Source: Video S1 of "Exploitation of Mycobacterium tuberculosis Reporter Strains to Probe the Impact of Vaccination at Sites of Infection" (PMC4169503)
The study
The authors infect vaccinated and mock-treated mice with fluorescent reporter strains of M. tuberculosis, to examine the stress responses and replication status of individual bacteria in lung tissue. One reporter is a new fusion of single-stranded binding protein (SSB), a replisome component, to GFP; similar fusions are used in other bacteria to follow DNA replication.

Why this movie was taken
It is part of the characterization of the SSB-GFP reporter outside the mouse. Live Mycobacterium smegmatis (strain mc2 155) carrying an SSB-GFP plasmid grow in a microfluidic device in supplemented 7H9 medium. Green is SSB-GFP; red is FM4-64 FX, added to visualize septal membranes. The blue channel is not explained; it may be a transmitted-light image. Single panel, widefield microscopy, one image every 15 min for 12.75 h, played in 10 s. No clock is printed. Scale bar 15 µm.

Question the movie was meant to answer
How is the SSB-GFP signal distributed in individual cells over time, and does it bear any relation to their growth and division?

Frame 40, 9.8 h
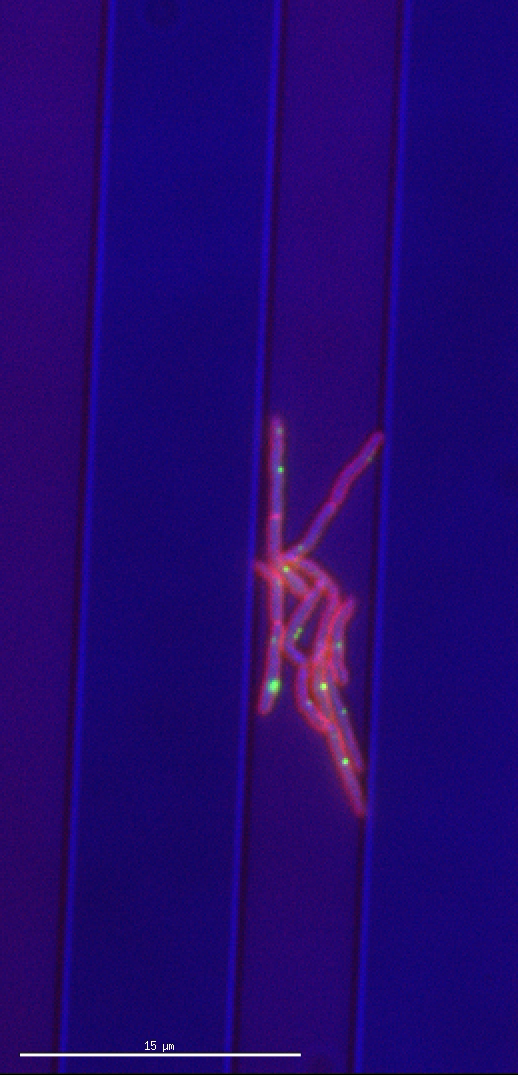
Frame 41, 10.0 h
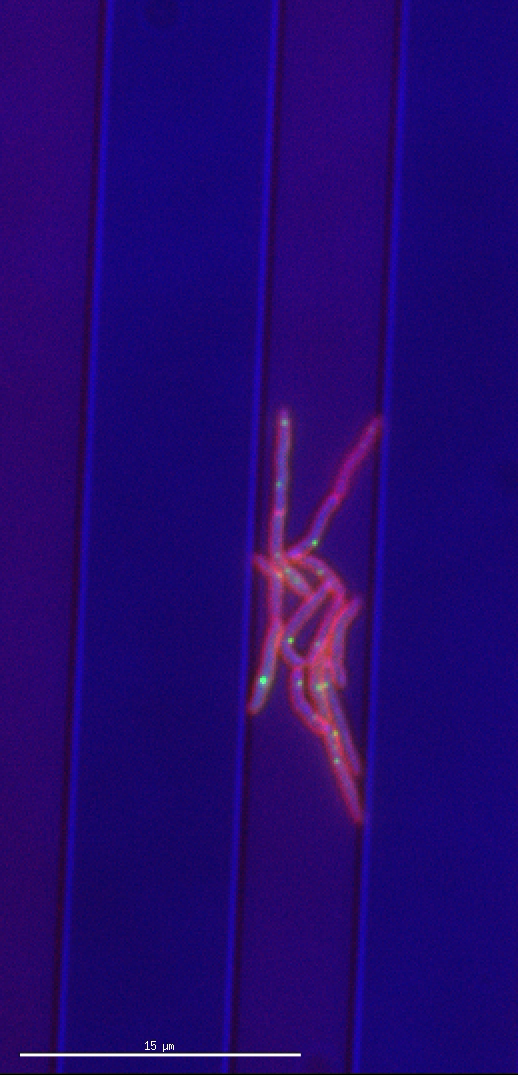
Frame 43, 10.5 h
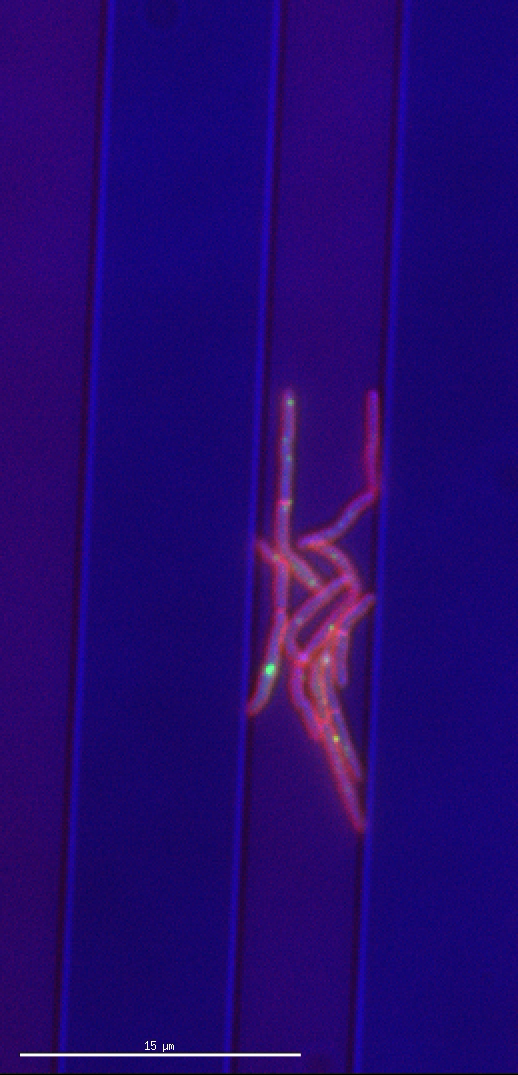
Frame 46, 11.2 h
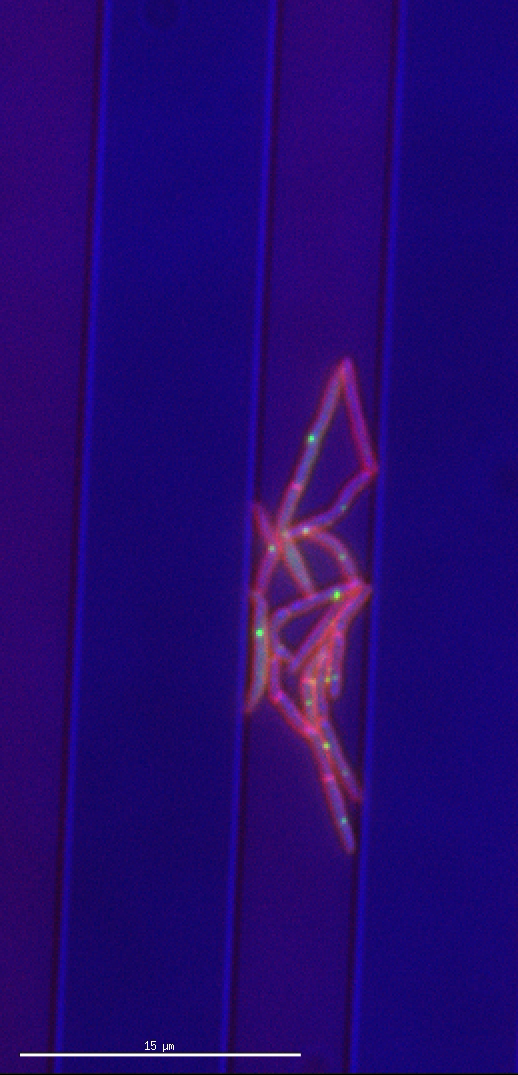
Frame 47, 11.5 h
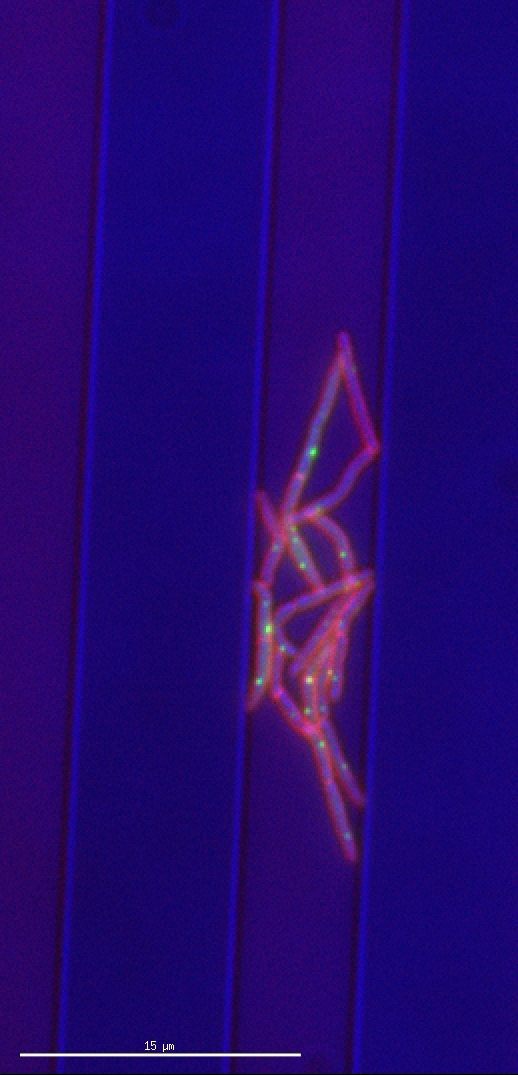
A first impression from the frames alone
One SSB-GFP focus grows abnormally large for over two hours, then gives way to separated foci at septation. Seen: from 8.8 h one focus brightens, is clearly oversized at 9.8 h, swells and tightens again between 10.0 and 10.8 h, and by 11.5 h has given way to separated foci on both sides of a new FM4-64 septum. The cell keeps growing and divides. Its diffuse SSB-GFP also looks higher than in most neighbours, which my notes did not weigh: extra fusion protein alone might enlarge a focus. Inference: clustered forks, long single-stranded DNA at stalled forks that later recover, or a reversible condensate of excess SSB. Known: E. coli SSB forms condensates in vitro, so the last is plausible but untested here. Clipped signal and a touching neighbour limit confidence.

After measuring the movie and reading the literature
A replication-protein spot briefly swells twice
In one growing mycobacterium, a spot of the DNA-binding protein SSB was greatly enlarged in two single frames 45 minutes apart, returned to ordinary size in between, and stayed bright as a new septum formed; why it swelled cannot be told from this movie.

Single-stranded DNA-binding protein coats exposed DNA at replication forks, so an SSB-GFP spot marks replication, and an enlarged one may mark extra exposed DNA, clustered forks or protein clumping. The markers needed to decide (DnaN, RecA or SOS, unclipped stacks) are absent, so the cause is untested.

Seen, in one cell: the spot is greatly enlarged in two frames, 9.75 and 10.5 h. These are the two largest integrated values among 1,477 detections, and the spot is 1.4-2.1 times wider than typical bright foci. No second cell reaches that size. The first reader's two-hour enlargement is not confirmed: at 10.25 h the spot is ordinary, and from 10.75 to 11.25 h it is bright but close to normal in width. Nor does it give way to separated foci. It continues into the upper daughter, while a new focus appears across the new septum.

Does the spot draw on the cell's free protein? Only partly shown. Off-focus signal is lowest at the two swellings (about 71 to 50, then 72 to 57), and frame-wide controls do not dip. But off-focus loss covers just 22% of the first gain, when total signal in the cell also rose 23%, and 67% of the second. Most of the dip lies on the side touched by a neighbour, and that side is also low later, with a compact spot. In an upper-cell lineage, off-focus signal fell in 1 of 2 clear focus gains, and a partial-window test showed it rising. I therefore do not claim a mass-balanced exchange.

Inferred: a temporary excess of single-stranded DNA fits the quick reversal, growth and later septum, and resembles large SSB features in UV-treated E. coli. Clustering of replisomes, which often split and merge in this species, is a strong rival: two spots precede one, and the second swelling fits two close spots, although the first fits one broad blob. A condensate is possible; E. coli SSB forms them in vitro. Clipping, a faint wide fit at 9.0 h and hand-placed cell ends also limit confidence.

The source paper counts foci to time the cell cycle; Figure 6 and the text read do not report focus size. The nearest paper opened is PMC13175387. What is left as new is one apparently spontaneous, brief, repeated enlargement in M. smegmatis: a modest new case of a known kind.

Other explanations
1) Merging or clustering of replisomes (about 25%). FOR: two foci in frames 37-38 and one from 41; splitting and merging is frequent in M. smegmatis; frame 43 fits two close spots. AGAINST: frame 40 fits one broad blob better; merging alone would not lower off-focus signal, though that dip is itself only partly secure.
2) Reversible condensate or clump of SSB-GFP (about 20%). FOR: plasmid-borne fusion; E. coli SSB condenses in vitro and redistribution has been proposed. Total per length rose about 9% at the first swelling, so a threshold effect is not excluded. AGAINST: total per length stayed 810-856 afterwards while the focus shrank and swelled again; ssDNA inhibits such condensation in vitro.
3) Neighbour overlap, focus change, clipping or display (about 10% for the whole effect; larger for the pool dip). FOR: clipped peaks, proximal side touched by a neighbour, total jumps 23% at frame 40. AGAINST: no neighbour is seen at the focus; other bright foci are not enlarged in frames 40 and 43 (3 and 1 foci, s1 2.45 and 3.08 px).
4) Higher expression alone (under 5%): may add to frame 40, but does not explain shrinkage at frame 42 and renewed swelling at 43.

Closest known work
Nearest: PMC13175387 (opened by passages). E. coli SSB-mTur2 forms large clusters, diffraction-limited foci and diffuse signal, and features grow more common after UV. Same: oversized SSB features. Differs: E. coli, UV-induced; diffuse signal not quantified.
PMC13175385 (opened by passages): microfluidic E. coli; focus intensity peaks about 6 min after UV, then falls; long-lived intense foci in recF/recO/recA mutants need RecJ. Differs: induced damage, population averages.
PMC6761567 (opened by passages) and PMC8069432 (opened by passages): M. smegmatis replisomes split and merge. Differ: DnaN/polymerase markers, no oversized SSB focus in the passages read.
PMC12143593 (opened by passages): E. coli SSB condensation in vitro, inhibited by ssDNA. Differs: no live-cell imaging in the passages read.
PMC11237743 (no match for SSB) and PMC5720831 (no imaging of SSB in passages returned) were opened.
PMC5293282 and PMC7847540: search results only.
Left as new: a brief, repeated, apparently spontaneous enlargement in one M. smegmatis cell without deliberate damage.

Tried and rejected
Rejected: sustained two-hour enlargement (frame 42 is ordinary); replacement by separated foci; two diffraction-limited spots at frame 40, but not at frame 43.

My earlier claim of a conserved, mass-balanced pool is withdrawn: it used frames 40-46 only and left out the rise from frame 39; end-jitter and step-by-step accounting do not support it for the first swelling.

Generality of the dip, whole-cell trace in the upper left-wall lineage, frames 20-45: of 2 frame steps with a focus-share gain above 0.08, off-focus signal fell in 1 (frame 23, -17%) and not in the other (frame 33, +3%). The correlation over 25 steps is -0.71, but share and off-focus median are arithmetically coupled and the automatic septum position jumps (68-114 px), so this is weak. A partial-window test in the same lineage showed diffuse signal rising with a bright focus at frames 34-36, against general depletion.

